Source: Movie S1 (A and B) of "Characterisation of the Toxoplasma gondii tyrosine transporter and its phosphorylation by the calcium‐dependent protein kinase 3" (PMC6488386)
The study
The authors build a Toxoplasma line (ApiAT5-3_loxP) in which the apiAT5-3 gene can be cut out by a 4 h rapamycin (RAP) treatment, and ask what the transporter does in the parasite's cycle of invasion, replication and exit from host cells.

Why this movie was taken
To follow living parasites late after treatment, in the third lytic cycle. Parasites grow in human foreskin fibroblasts. Two wells are side by side; from the colours, A should be the DMSO control and B the RAP-treated line (the file does not label them). Green (YFP) marks parasites that have lost apiAT5-3; unexcised ApiAT5-3_loxP parasites carry no colour. Red marks tdTomato-expressing RH parasites with an intact gene, mixed in 1:1 as an internal reference. Grey is transmitted light. Filming began about 29 h after seeding, one frame per 30 min; the printed clock runs 0 to 23 h. No scale bar is visible.

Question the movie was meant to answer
How do parasites lacking apiAT5-3 behave over time compared with parasites that keep it, in the same well and in the control?

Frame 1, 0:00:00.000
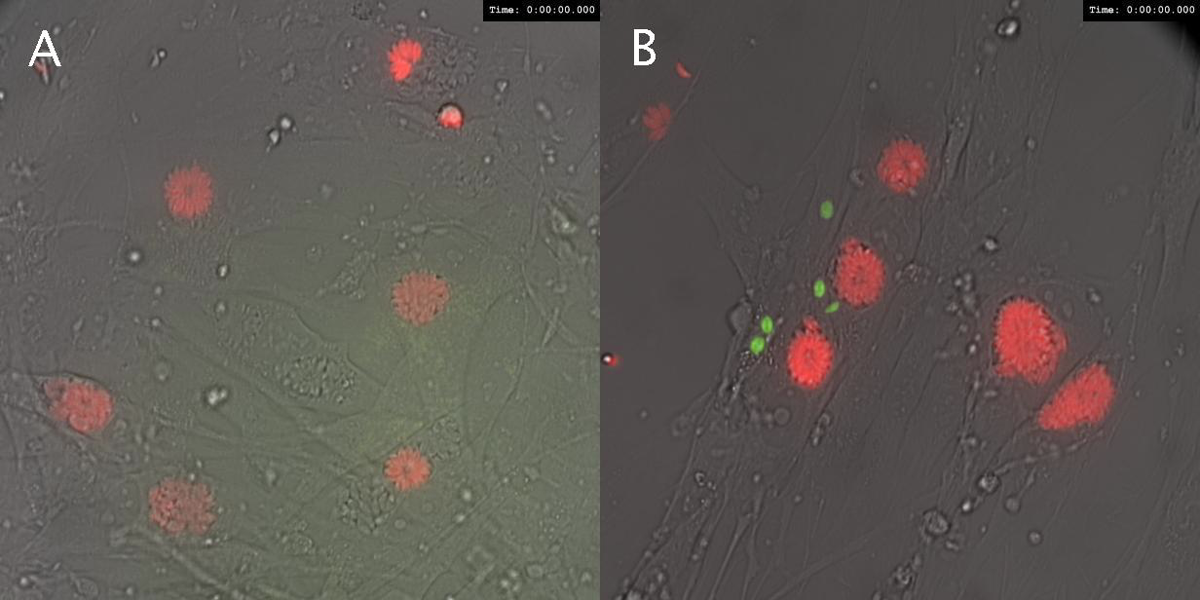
Toxoplasma tachyzoites live by a lytic cycle: each invades a fibroblast, seals itself in a parasitophorous vacuole, divides by building two daughters inside the mother, and eventually breaks out to infect neighbours. The parasite cannot make several amino acids and must take them from its host. ApiAT proteins form a family of plasma-membrane transporters, several of which are known to carry amino acids, so losing ApiAT5-3 could plausibly starve the parasite. The experiment asks which step then fails: division, egress or reinvasion.

About 29 h after seeding, the tdTomato parasites in both wells have already divided through several rounds, filling their vacuoles with dense rosettes of radiating cells. In the control, no YFP parasites are evident; granular, uncoloured clusters in some host cells are probably vacuoles of unexcised ApiAT5-3_loxP parasites. In the RAP well, the YFP parasites that have lost apiAT5-3 appear as five small bodies beside full tdTomato rosettes. Three of them show a lengthwise cleft, so these are probably pairs that have divided once or are finishing a division; a slender one looks single.

Because both share the same well, poor host cells or medium cannot easily explain the gap. Slow or arrested division fits best, but recent invasion would look similar from one frame; whether these bodies divide over the coming hours will distinguish them.

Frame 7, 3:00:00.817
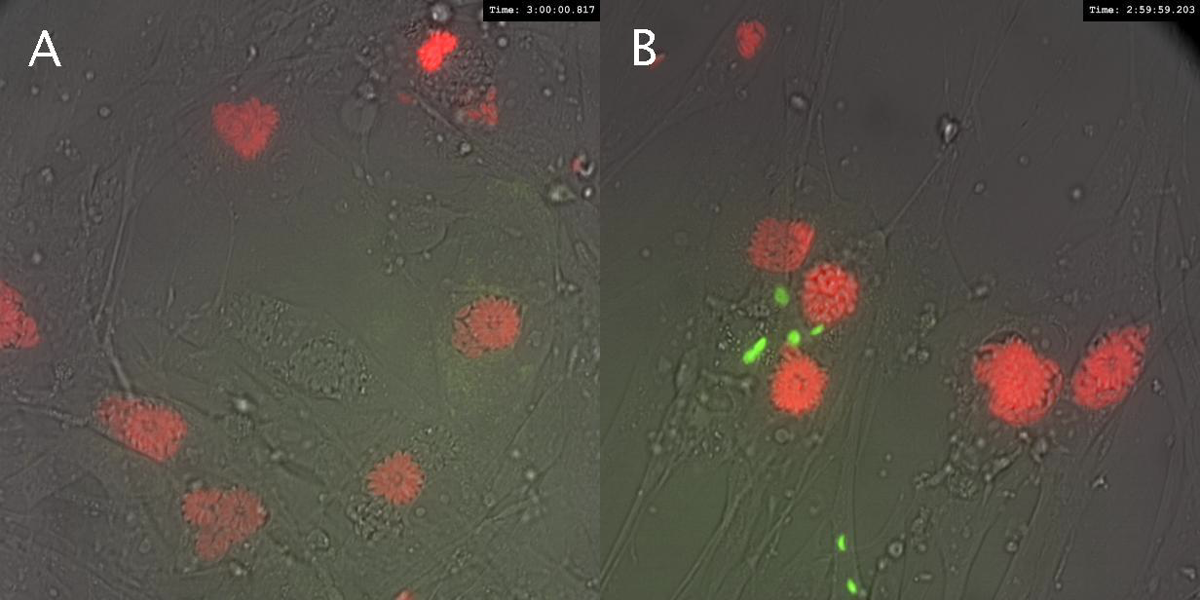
The parasites lacking apiAT5-3 stay small: none of the original five YFP bodies becomes a visibly larger group in three hours. They keep their places beside the tdTomato vacuoles as the whole cluster draws together, probably carried by the moving or contracting fibroblast. That shared movement suggests they are inside host cells, so they have probably invaded and stalled afterwards. The two lowest bodies now lie end to end, most likely because they were brought together rather than because one divided. RH tachyzoites typically need about 6 to 8 h per division, so this interval cannot yet separate arrest from recent invasion.

Two more slender YFP parasites enter the field from about 2 h, gliding or carried by a host cell.

Most tdTomato rosettes remain intact while they shift and deform with their hosts. In the control, one compact, rounded tdTomato body gives way between 2 and 2.5 h to a looser scatter nearby, possibly a ruptured vacuole or dying host cell releasing parasites.

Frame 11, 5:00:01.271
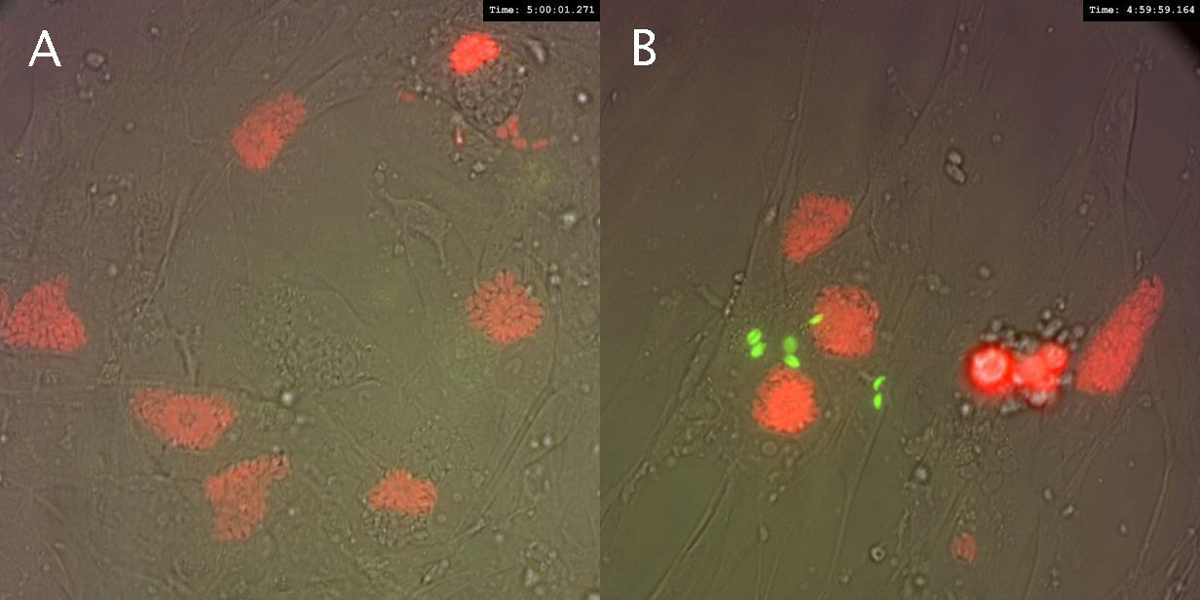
The parasites lacking apiAT5-3 still do not multiply: the original five YFP bodies remain five at 5 h, although neighbours have slid from end to end to side by side. One is rounder and dimmer than the rest, possibly unhealthy or simply out of focus. Five hours approaches one RH division cycle, so the case for slowed or arrested division strengthens without yet being settled.

The two slender YFP parasites reach the group over two hours, closing from nearly three body lengths apart to about one. So wide a gap argues against one shared vacuole. Gliding tachyzoites typically move at micrometres per second, so this slow travel favours transport in or on a migrating fibroblast over independent gliding.

In the same well, the host of a large tdTomato vacuole appears to collapse. It starts blebbing by 4.5 h, and by 5 h the parasites are packed into bright, rounded masses ringed by blebs. Host death or the prelude to egress could explain this, but no parasites are yet seen dispersing. The tdTomato rosette beside the YFP bodies compacts within a rounded, sharply outlined host at 3.5 to 4 h, is folded at 4.5 h, and spreads again intact by 5 h, so host contraction can be reversible. Control rosettes mostly persist, changing shape.

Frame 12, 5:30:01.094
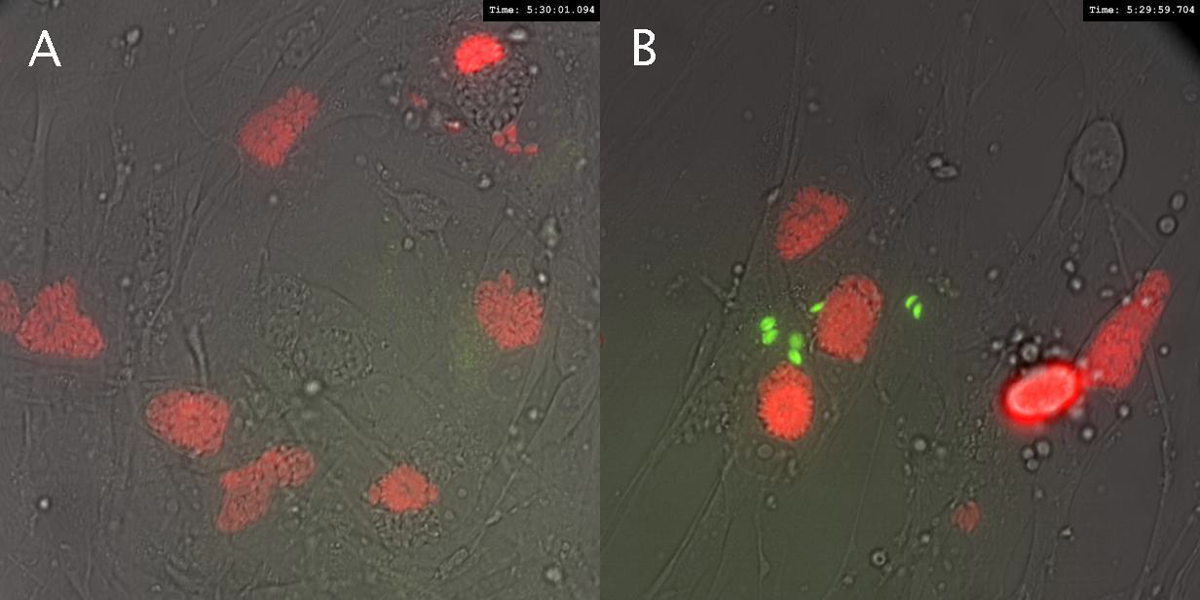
The dying-looking host in the RAP well still holds its tdTomato parasites. Over 30 min its lobed, bright masses merge into one smooth oval, while many of the surrounding blebs scatter or disappear. Egress should have left a loose spray of crescent-shaped parasites, so containment within a rounded-up, detaching host fits better. Its brightness probably reflects thickness rather than more tdTomato.

The two slender YFP parasites travel together past the neighbouring rosette, about five or six body lengths, and turn from nearly end to end to more side by side. Moving together over that distance supports carriage by one migrating fibroblast, but their spacing is still shrinking, so they more likely sit in separate vacuoles than in one.

The original YFP bodies show no clear growth. The two in the left-hand group look cleft lengthwise, as they did when filming began, so each is probably a pair rather than a single parasite. That would mean a division before or around the start of the movie and none completed in the five hours since, making slow growth or later arrest as plausible as a block straight after invasion.

Control rosettes only change shape.

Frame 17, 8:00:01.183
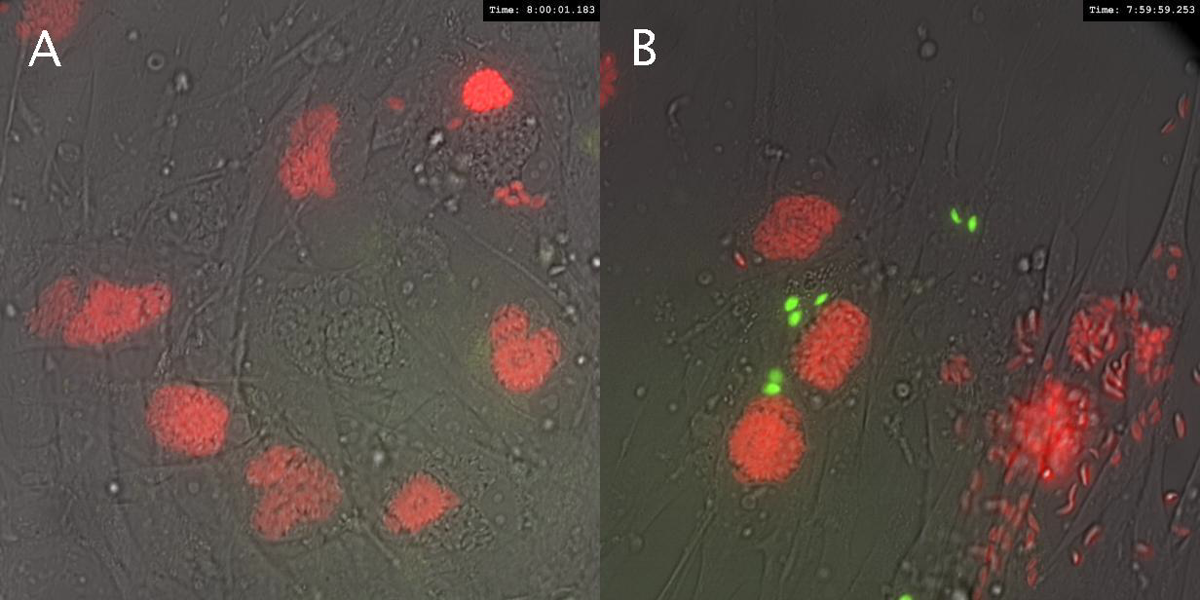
The tdTomato parasites in the RAP well now complete the lytic cycle. The rounded vacuole loses its smooth edge by 6.5 h, and separate crescents spill out by 7 h. The rounded host therefore held its parasites for roughly an hour before release. Its neighbour stays compact until 7.5 h, then breaks up by 8 h, probably through its own egress, perhaps triggered by a shared or damaged host. Tachyzoite egress is known to depend on calcium-driven secretion and motility, but these frames cannot separate that from passive release by a dying host. Whether the scattered parasites have reinvaded is unclear.

The original five YFP bodies are still five, with no clear growth, while the tdTomato rosette beside the lower two covers nearly half as much area again as at 5.5 h. A small tdTomato vacuole that entered the field by 4 h with only a few parasites also grows, so even young vacuoles that keep the gene are dividing here. Eight hours covers about one RH cycle, so recent invasion is now a weaker explanation than slowed or arrested division. The slender pair slows after 6.5 h and its gap widens again. Control rosettes reshape without egress.

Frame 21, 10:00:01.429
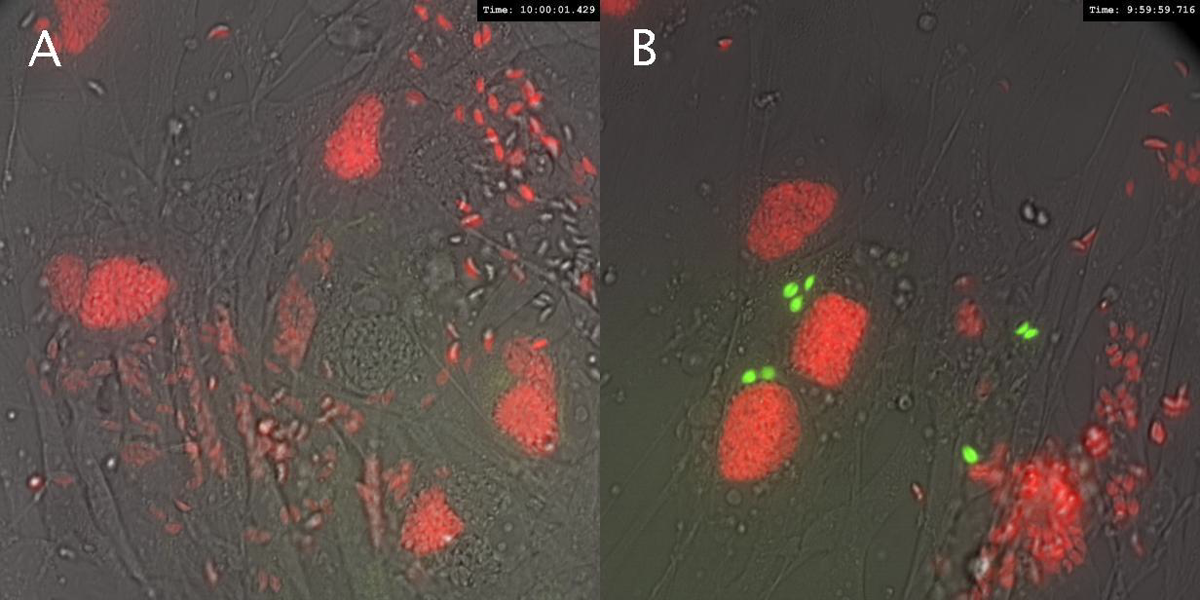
Parasites in the control now complete the lytic cycle too. One tdTomato rosette bursts between 8 and 8.5 h and its neighbour by 9 h. Also by 9 h, a host carrying both a compact tdTomato body and a granular cluster breaks open, releasing tdTomato and uncoloured crescents together. This supports the earlier identification of such clusters as vacuoles of unexcised ApiAT5-3_loxP parasites, which grew to large numbers and left the host much as the reference parasites did. Host rupture by one vacuole may have freed the other. Within about an hour of the rosettes bursting, spindle-shaped fibroblasts beside them are packed with plump tdTomato parasites, one by 9.5 h, probably mass reinvasion. In the RAP well some released parasites likewise form loose groups of plumper bodies.

The five YFP bodies remain five while the rosette below them enlarges. Ten hours exceeds a usual RH cycle, favouring arrest or severe slowing. A YFP body that entered the field at 8 h, cleft lengthwise at 9 h, may be a pair; it travels with a tdTomato body of about the same small size, a useful partner to compare. The slender two draw back together side by side, which fits a shared host.

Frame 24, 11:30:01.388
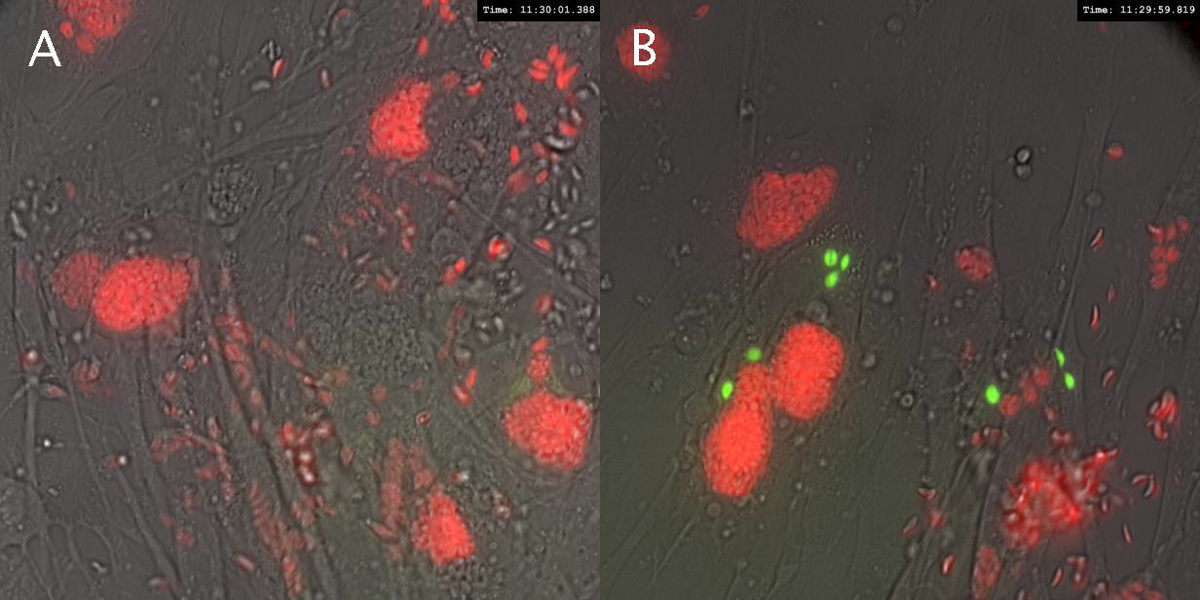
The parasites lacking apiAT5-3 remain stalled as their hosts reshape around them. The original YFP bodies are still five at 11.5 h, and the upper trio moves together without enlarging. One of its members again shows a clear lengthwise cleft, so it is probably two parasites side by side. The same body was already cleft when filming began, and its area has not risen since 6 h, so this is an old division, or one that is very slow to finish, rather than renewed growth.

The lower two separate as the neighbouring tdTomato rosette stretches and pushes a lobe between them. They therefore probably occupy separate vacuoles rather than being sisters in one. The slender pair also parts and rejoins loosely end to end while moving toward the YFP body that arrived at 8 h, again arguing against a shared vacuole.

In the control, the fibroblast packed with tdTomato parasites shortens by 11 h and gives way to scattered crescents by 11.5 h. It had filled only about two hours earlier, too soon for a normal growth cycle, so host rupture from over-infection, or egress set off by its surroundings, fits better than a mature vacuole opening. Released tdTomato parasites in the RAP well keep dispersing, with plumper groups among them that may be reinvaders.

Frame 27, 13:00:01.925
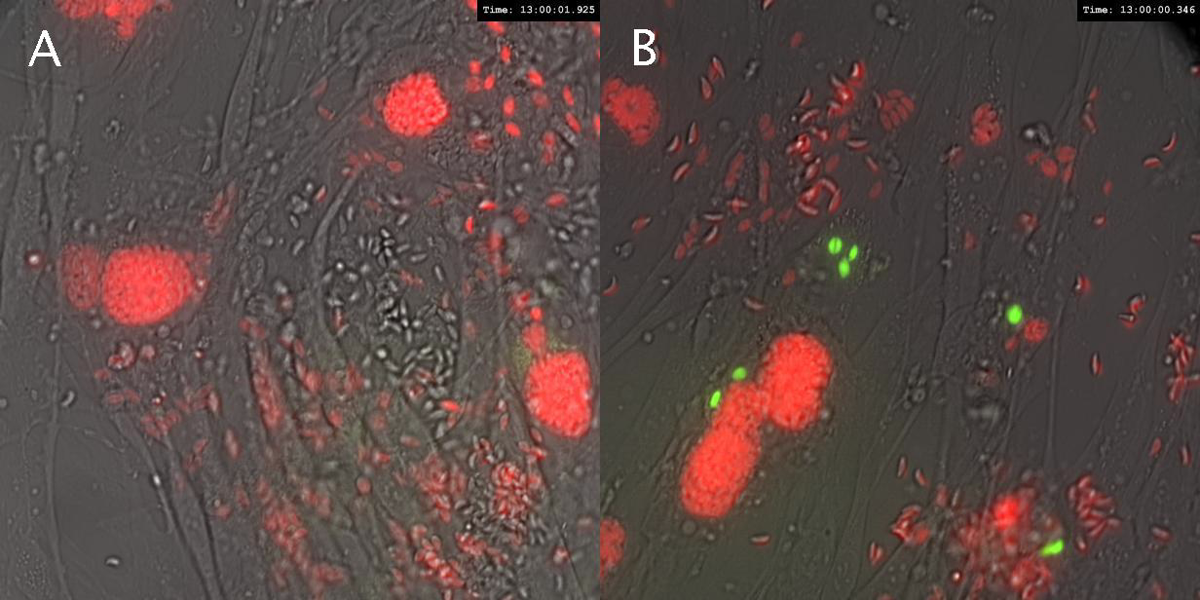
Parasites that keep apiAT5-3 go on leaving their hosts, while those without it neither multiply nor exit. In the control, the large granular cluster becomes a field of separate, uncoloured crescents between 11.5 and 12 h, direct evidence that the uncoloured parasites, most likely unexcised ApiAT5-3_loxP, reach high numbers and egress. A tdTomato rosette below it breaks up by 13 h.

In the RAP well, the upper tdTomato rosette compacts by 12.5 h and scatters as crescents by 13 h. The YFP trio beside it stays put with its cleft member unchanged, so this nearby egress neither visibly frees nor disperses them. They may occupy another host, or lack the ability to respond. The original YFP bodies are still five.

The newer YFP body moves several body lengths with its tdTomato companion, suggesting carriage in one fibroblast. The two were about equal in size at 8.5 h; the tdTomato partner has since become a small rosette while the YFP body remains one cleft body, little larger. Probably in the same cell, then, only the parasite that keeps the gene divides. The slender pair reaches the remains of the earlier egress and now appears as one elongated body, probably two overlapping parasites.

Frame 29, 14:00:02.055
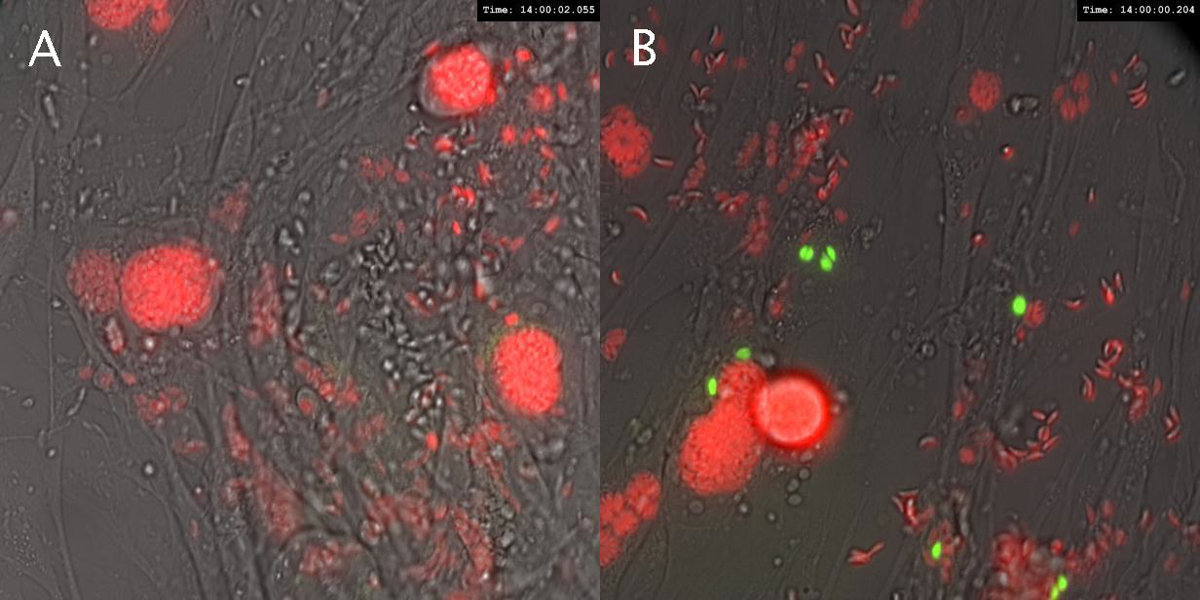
The host around one large tdTomato vacuole in the RAP well rounds up and probably loses its grip on its surroundings. By 13.5 h the vacuole has drawn in among blebs, and by 14 h it is a smooth, bright sphere, much as the first host looked before its parasites spilled out. Egress may follow, but no crescents are leaving yet. The adjoining tdTomato rosette and the lower two YFP parasites are not drawn into the sphere, so they probably occupy another host.

A control host rounds up too: its tdTomato rosette tightens by 13.5 h, then sits off-centre, still granular, inside a rounded cell at 14 h. Rounding is therefore not specific to the RAP well.

The original YFP bodies remain five, even as their trio shifts and tightens. Another YFP body appears beside the egress remains at 13.5 h, while the slender pair still looks double. It is more likely an arrival than a product of division, though the pair's overlap makes counting uncertain.

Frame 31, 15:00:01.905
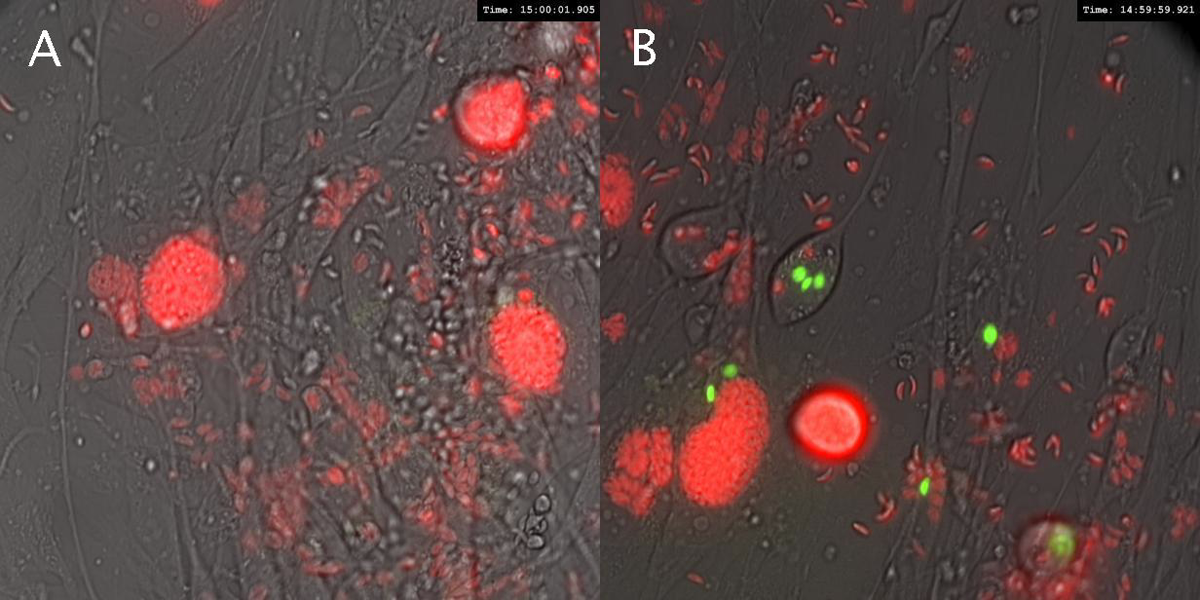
The fibroblast holding the YFP trio draws itself up, directly supporting that these parasites lacking apiAT5-3 are intracellular. By 15 h it has pulled into a thick spindle whose sharp outline encloses all three, plus two small tdTomato bodies, probably recent reinvaders from the nearby egress, although overlap in depth is possible. A neighbouring host with several tdTomato parasites retracts similarly. The trio therefore sat in an intact host while its neighbour's parasites escaped, so its stillness at 13 h says little about any egress defect. The YFP bodies remain three, and the lower two also persist without growth.

The tdTomato-filled sphere separates from the adjoining rosette by 15 h without releasing parasites, supporting separate hosts and loss of adhesion. The slender pair, end to end at 14.5 h, blurs within a rounded cell also containing tdTomato by 15 h; host rounding has probably lifted it out of focus.

In the control, the rounded host likewise keeps its tdTomato parasites, and the other large rosettes stay intact.

